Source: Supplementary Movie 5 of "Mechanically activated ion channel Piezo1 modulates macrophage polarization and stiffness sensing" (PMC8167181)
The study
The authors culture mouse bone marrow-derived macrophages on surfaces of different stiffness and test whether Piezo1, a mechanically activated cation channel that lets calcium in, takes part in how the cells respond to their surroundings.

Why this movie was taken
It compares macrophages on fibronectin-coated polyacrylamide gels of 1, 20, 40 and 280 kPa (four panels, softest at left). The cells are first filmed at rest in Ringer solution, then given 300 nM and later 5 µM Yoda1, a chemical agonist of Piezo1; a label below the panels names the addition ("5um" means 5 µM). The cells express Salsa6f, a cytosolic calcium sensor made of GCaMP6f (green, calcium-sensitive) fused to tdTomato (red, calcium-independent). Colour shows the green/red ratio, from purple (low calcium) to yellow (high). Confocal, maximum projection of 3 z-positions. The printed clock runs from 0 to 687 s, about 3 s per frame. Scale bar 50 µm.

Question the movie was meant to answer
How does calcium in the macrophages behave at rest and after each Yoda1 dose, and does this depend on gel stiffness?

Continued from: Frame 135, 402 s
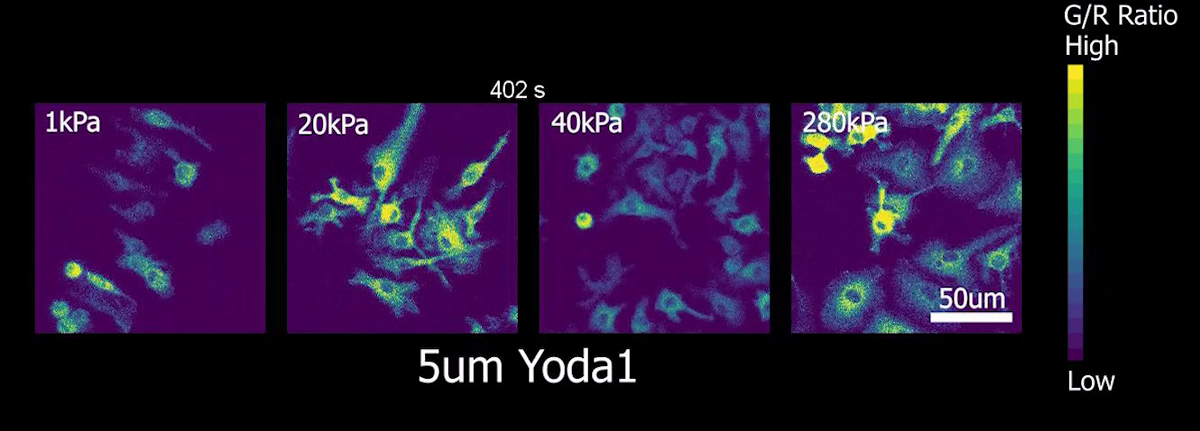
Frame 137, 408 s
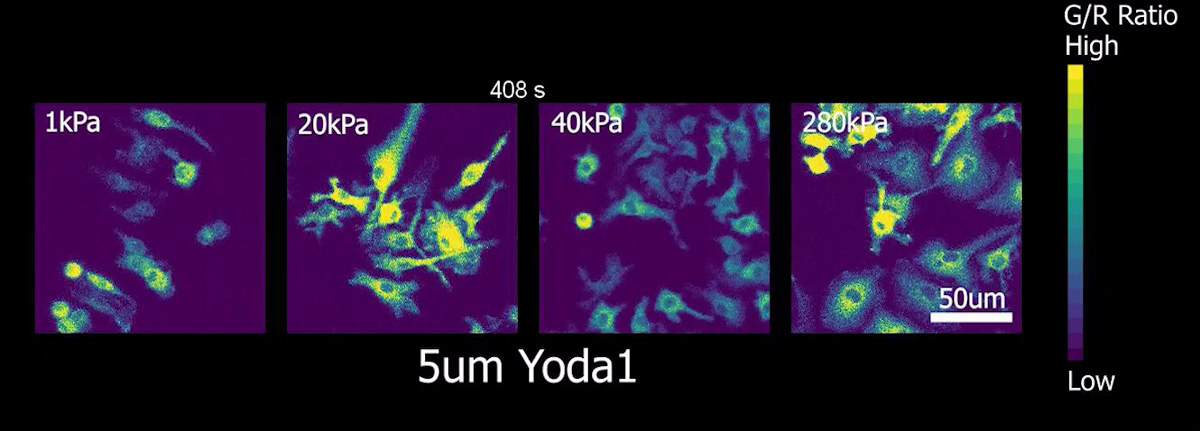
Calcium entry still exceeds clearance in the 20 kPa macrophages, and several now exceed the displayed Salsa6f range, taking their mean past that of 280 kPa. In the tall cell and the broad cluster cell, the saturated zone beside the nucleus grows over 6 s, while the tall cell's long extension and the broad cell's outer cytoplasm stay mid-range. This fits ER release adding to Piezo1 influx in the cell centre, but a uniform rise would also push the thicker region past the display limit first. The spindle cell nearly fills, and a thin elongated cell crossing beneath the cluster doubles its ratio along its length between 402 and 408 s. The faint spread cell still barely responds.

On 1 kPa, the elongated cell levels off while its round neighbour stays high, and the round cell with the short process, a corner cell and the lower cell of the larger pair keep rising. The 40 kPa cells also keep climbing, mostly to mid ratios, as most broad 280 kPa cells slow towards a plateau. Response size therefore still does not simply follow stiffness at this dose.

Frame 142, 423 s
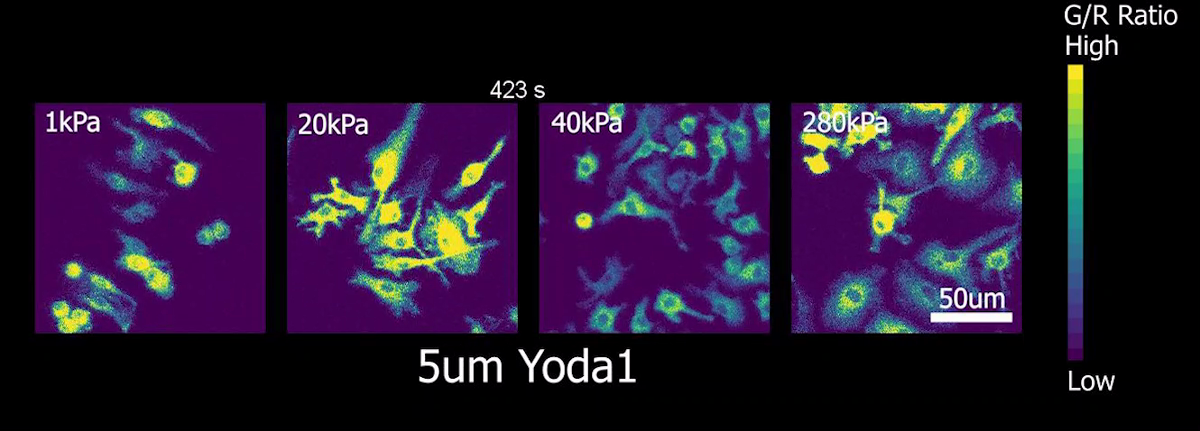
Macrophages on 1 kPa are now being recruited one after another, so the 5 µM response on soft gel is spread out in time rather than absent. The round cell with the short process climbs to near the top of the Salsa6f range, and the corner cells and uppermost cell also rise. In two touching pairs, one cell leads: in the larger pair, the second cell rises mainly after 414 s and is near maximum by 423 s; in the small doublet, the partner jumps between 417 and 423 s. These followers lag their leaders by about 13 to 15 s, but the two pairs lie apart and their followers rise within the same few seconds, as do faint spread cells elsewhere. That fits a group of slower cells each reaching its threshold for Piezo1 influx and ER release better than a signal such as ATP passed within each pair, though ATP is not excluded. The faint spread cells reach only about a third of the range.

The 20 kPa cells stay high, and the lower branched cell at the cluster's edge fills further. On 280 kPa, the small cell's arms dim slightly while its body stays clipped at the display limit, so which clears first cannot be judged. Broad cells largely plateau. Several 40 kPa cells rise modestly.

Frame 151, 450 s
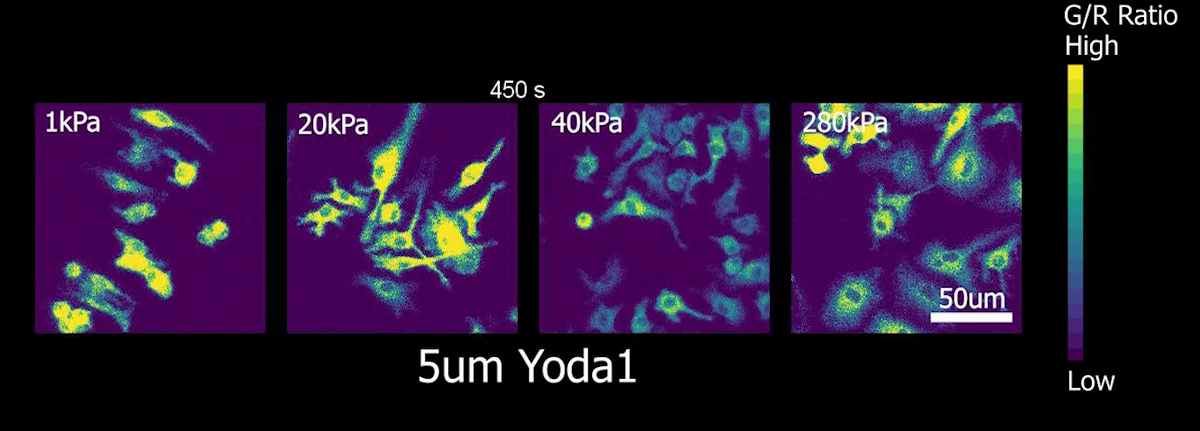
Higher agonist is now sustaining calcium entry in many macrophages while clearance takes over in others, and the balance differs between gels. On 1 kPa, recruitment continues: the small doublet, which had nearly filled by 429 s, stays high, with the late partner still creeping up as the first begins to ease, two spindle-shaped cells in the middle of the field rise, and the larger pair stays saturated. A fainter spread cell rises to just over half of the range near 429 s and falls again, and the small round cell dips, so these cells still run on separate schedules.

Most 20 kPa cells stay at or near saturation 60 s after the 5 µM label, a time by which much of that population was falling at 300 nM. More Piezo1 openings per cell would sustain such influx, although the lobed cell is again declining, so its clearance may be strong or its current small.

On 40 kPa most cells dim gradually. On 280 kPa the small armed cell steps down between about 435 and 441 s, its lower arm emptying furthest, while the cluster stays saturated and broad cells hold. The softest gel is thus gaining calcium as 40 kPa loses it, against a simple stiffness ranking.

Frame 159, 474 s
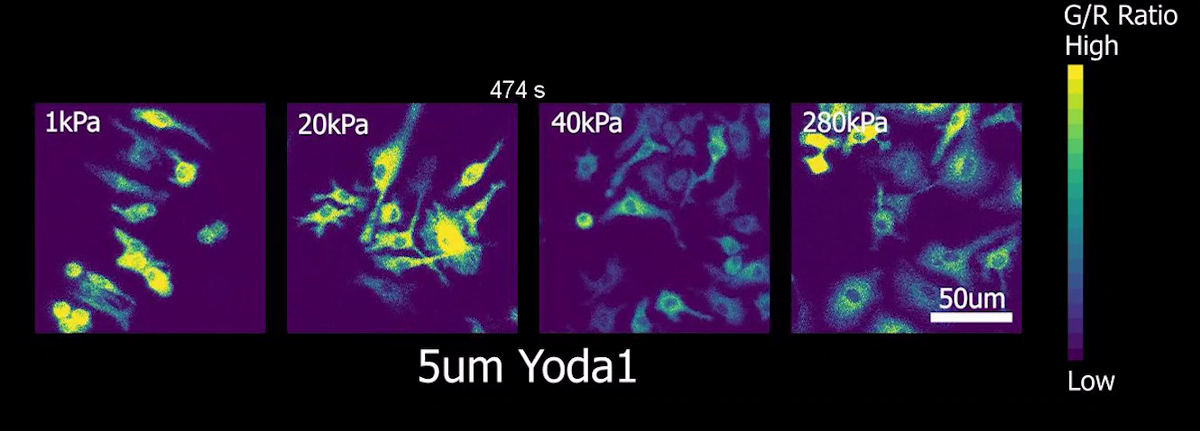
Clearance is now gaining on calcium entry across all four gels despite 5 µM Yoda1, so the higher dose delays recovery in many macrophages rather than preventing it. On 280 kPa, the broad cells that had held now dim steadily, and the small armed cell's short process revives around 459 to 462 s, with its body holding, before both fall, the body to mid ratios and the process lower. That brief revival suggests renewed influx, perhaps local to the process, or ER release before pumps and SERCA win. In the broad cell at the thin process, a raised patch beside the nucleus outlasts the outer signal, again fitting slower clearance or ER release there, or simply thicker cytoplasm.

On 1 kPa, the small doublet reverses its late climb, and its two cells move out of step: the first falls by half to about 462 s and partly recovers by 471 s, while its partner falls only from about 465 s, to half of its peak by 474 s. The larger pair and corner cells stay high. The lobed 20 kPa cell nears baseline while its neighbours lose only some of their saturation, and 40 kPa cells fade further. The 280 kPa cluster remains saturated, so this is unlikely to be simple bleaching; cells differ in how long influx persists.

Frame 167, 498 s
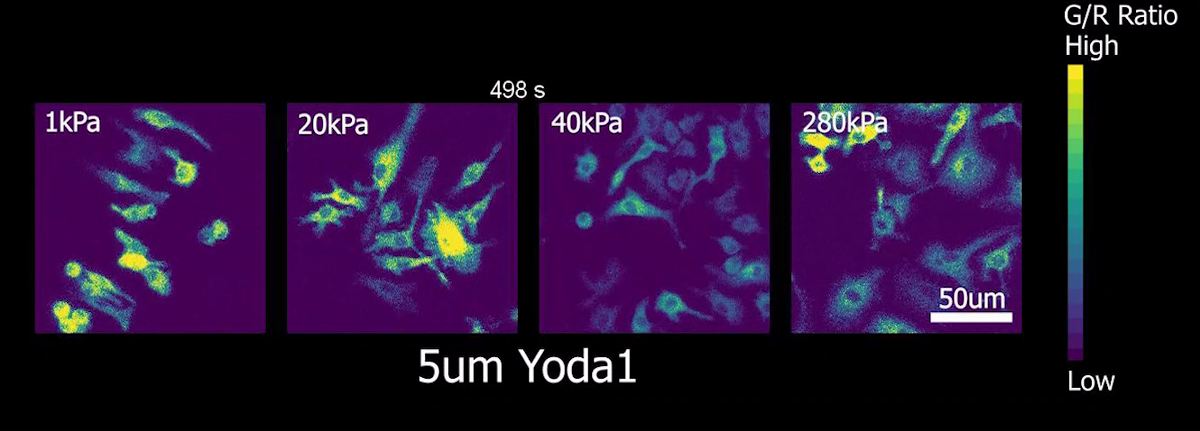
Clearance now overtakes calcium entry even in strong responders, but cells leave the plateau separately and some thin processes move against their cell bodies. On 20 kPa, the small rounded cell at the cluster's centre and the angular cell below it drop from high to mid-to-low Salsa6f ratios, mostly between 477 and 489 s, while the spindle and tall cells decline more slowly. The broad cluster cell stays saturated, which argues against agonist loss or bleaching as the common cause.

As the angular cell empties, the tip of a thin process, probably its own, brightens around 480 to 486 s. On 280 kPa, the small armed cell first re-fires, peaking near 483 s at three-quarters of the range, then its body falls by half by 492 to 498 s while its short process doubles in ratio. Local Piezo1 openings in thin, membrane-rich processes could do this, with pumps and buffers confining the calcium, though local ER release is possible.

Only the lowest cell of the 280 kPa cluster slips a little below saturation. On 1 kPa, one of the larger pair falls ahead of its partner, while one cell of the small doublet rises again as the other keeps falling, so recovery remains interruptible.

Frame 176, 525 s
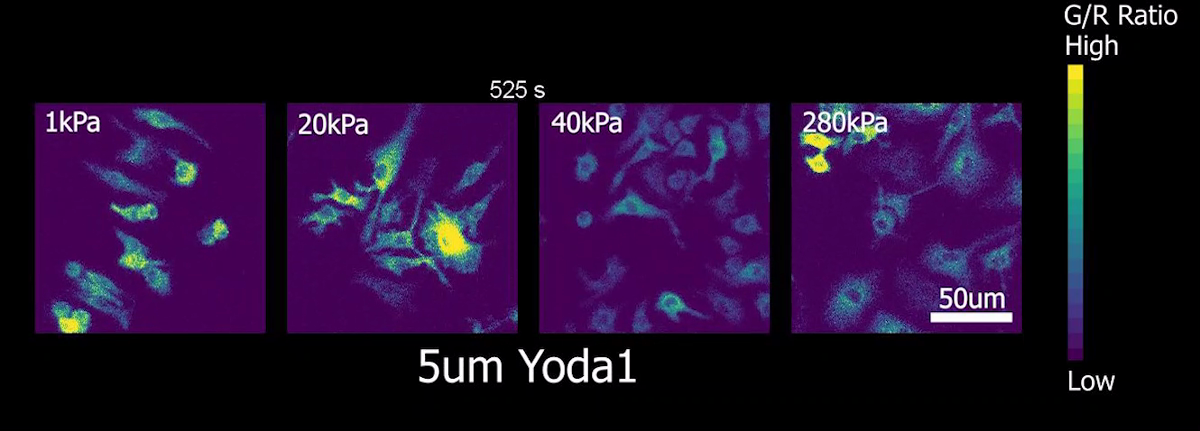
Clearance is now winning in most macrophages on all four gels, and many late-recruited 1 kPa cells have joined the decline. In the larger 1 kPa pair, the upper cell holds saturation until about 513 s, then loses roughly a fifth of its signal by 522 s, well after its partner, and is edging up again by 525 s. Such a plateau followed by a quick drop could mean that Piezo1 influx or ER release falls towards pump and SERCA capacity, although clipping may hide an earlier start. The small round cell and one corner cell fall by about half or more, while another corner cell and one cell of the small doublet stay high.

On 280 kPa, the small armed cell loses its short-process signal by 507 s with hardly any rise in its body, again consistent with local entry and rapid local clearance; the wedge-shaped cell beside it gives its own brief rise near 501 s. The elongated cell empties more gradually. The cluster's two rounded cells remain at or near saturation, the lower one dipping near 510 s and refilling. On 20 kPa, the broad cell's saturated zone contracts toward its centre, where calcium may linger or thicker cytoplasm may simply read higher. Most 40 kPa cells keep fading.

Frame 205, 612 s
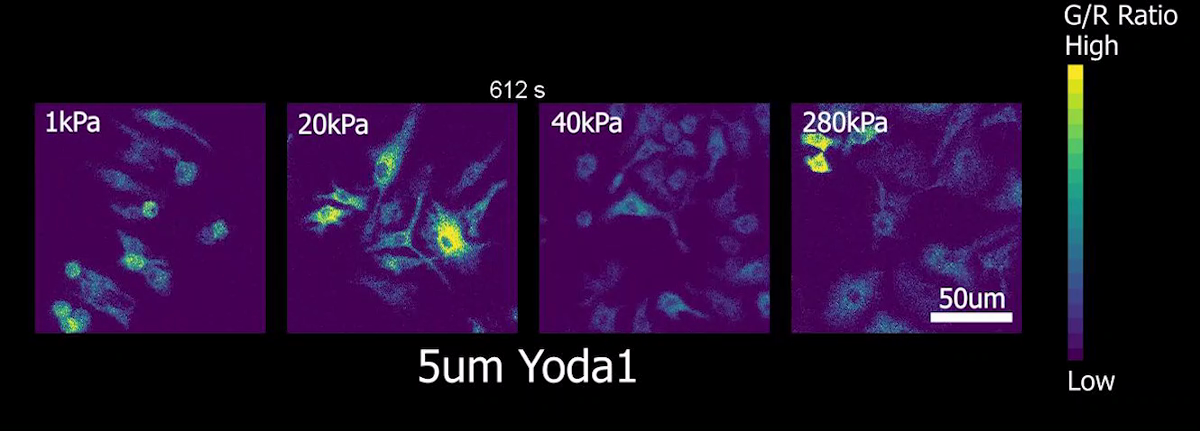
Repeated calcium transients now ride on the falling 5 µM response, as they did late in the 300 nM dose, in both 20 and 1 kPa macrophages. The tall 20 kPa cell peaks near 550 s, drops by half by about 567 s, peaks again near 597 s and dips by 609 s. At 597 s a thin process below it, probably its own, lights up strongly at its end along with the body, unlike the isolated process signals earlier. Of the two branched cells at the cluster's edge, the lower flares near 549 s, is low at 567 s and is high again by 612 s, while the upper is brightest at about 555 to 570 s and then fades, so the two alternate. Such out-of-step repetition fits ER release and refilling fed by Piezo1 influx, though fluctuating Piezo1 opening could do it.

The broad cell's saturated zone shrinks to expose its nucleus. On 1 kPa several cells re-fire at different times: the upper cell of the larger pair near 555 s, the small round cell near 560 s, and one cell of the doublet near 573 and again near 603 s. Spread 280 kPa cells and most 40 kPa cells keep fading, while the 280 kPa cluster's rounded cells stay high and fluctuate.

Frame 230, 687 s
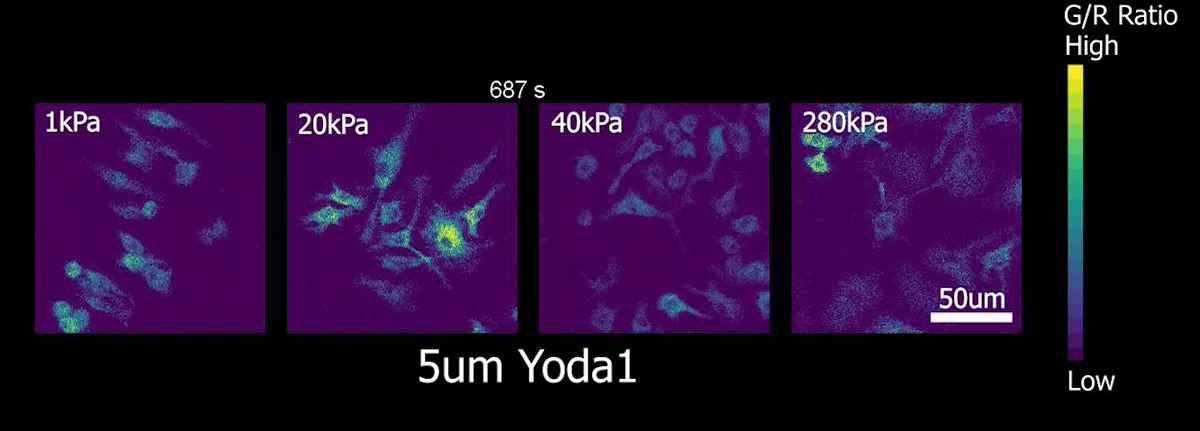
Clearance now dominates in most macrophages, but falling mean calcium does not mean quiet cells. On 20 kPa the two edge cells trade places: the lower drops from near maximum by 624 s as the upper flares, falls by about 650 s, flares again near 663 s and declines. The tall cell peaks again at about 621 s, with a smaller rise near 669 s, and the small cell beside the broad one rises near 639 and 675 to 687 s. The broad cell's perinuclear signal shrinks until about 660 to 675 s, then partly recovers, so even slow responders can re-fire. ER release and refilling fed by Piezo1 influx remains the likeliest explanation.

On 1 kPa a cell of the larger pair flares at 663 s and the small round cell near 675 s. On 280 kPa the wedge-shaped cell rises from about 633 s and its thin process follows, strongest near 648 s, so that signal belongs to a whole-cell rise, not to the process alone; a short process brightens weakly over a low body at 684 to 687 s. The cluster finally leaves saturation.

Across the movie, early response size followed stiffness at 300 nM, with 1 kPa smallest and latest and 280 kPa largest, but at 5 µM neither size nor persistence did; one small field per gel limits that comparison.

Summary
These macrophages set cytosolic calcium by balancing entry and ER release against pumps and ER uptake, and Yoda1, by favouring open Piezo1, tips that balance toward entry. At rest (0 to 87 s) Salsa6f ratios stayed low on all gels, with one weak spontaneous transient on 40 kPa. After 300 nM (label from 90 s), calcium rose by 96 to 99 s on 280 and 40 kPa and by about 102 s on 20 kPa. The 1 kPa population stayed flat until about 129 s, when one cell fired; a few others followed from about 144 s, modestly. Most responders were falling by 138 s despite continued agonist, and single cells on every gel then fired out of step, over means that stayed above rest on the three stiffer gels. After 5 µM (label from 390 s), calcium rose again, first on 280 kPa, with the earliest 1 kPa cells only seconds behind, and many 1 and 20 kPa cells were near or at the display limit by 450 s. Clearance was gaining on all gels by about 474 s. By 687 s most cells were low again, apart from scattered transients, the broad 20 kPa cell and a few 280 kPa cells. ER release probably amplified the influx, but was not measured.

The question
The movie answers partly. It shows clearly that resting calcium is low and mostly steady, and that each dose raises it, with a stronger, longer and more widespread response to 5 µM, especially on 1 and 20 kPa (compare 120 and 450 s). Stiffness dependence is clearest early at 300 nM: at 120 s the mean rise is about 36% of the displayed range on 280 kPa, 26% on 40, 20% on 20 and almost none on 1 kPa. At 5 µM this order is lost: 280 kPa leads by a few seconds, but by 450 s 1 and 20 kPa exceed 280 kPa, and 40 kPa is lowest. So stiffness may matter most when agonist is limiting, though ratio clipping, prior exposure to 300 nM, possibly uneven drug arrival and one field per gel prevent a stiffness rule. This movie has no Piezo1-deficient cells; in the paper's companion movie of macrophages on dishes, 300 nM Yoda1 drives many control cells to the display limit but almost no Piezo1-knockdown cells, which supports Piezo1 as the entry route.

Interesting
First, a short thin process brightened while its cell body stayed low or fell (280 kPa at about 321 and 498 s, weakly at 687 s). This could mean local Piezo1 entry confined by buffers and pumps. I am fairly sure of the first two events, unsure of the source. A longer process at 648 s is not an example, because its own cell rose first. Membrane-tethered calcium sensors with tagged Piezo1, with and without external calcium, would test it.

Second, cells fired repeatedly under constant agonist, out of step with neighbours (20 kPa, 249 to 321 s and 540 to 687 s; single cells on 1 and 40 kPa too). ER release and refilling is likely, but fluctuating channel opening remains possible, and some firing may be spontaneous: the companion gel movie marks occasional events in unstimulated cells on every stiffness. Blocking IP3 receptors or SERCA, alongside Piezo1 deletion, should separate them.

Third, in two touching 1 kPa pairs one cell led and its partner followed 13 to 15 s later at 5 µM. Piezo1-dependent ATP release is known in other cells (PMC6853025), but both followers, and spread cells elsewhere, rose within the same few seconds near 415 to 421 s, which fits slower cells reaching their own thresholds better than a signal within each pair. Apyrase or P2 receptor blockers, with lag times compared between touching and isolated cells, would test this.

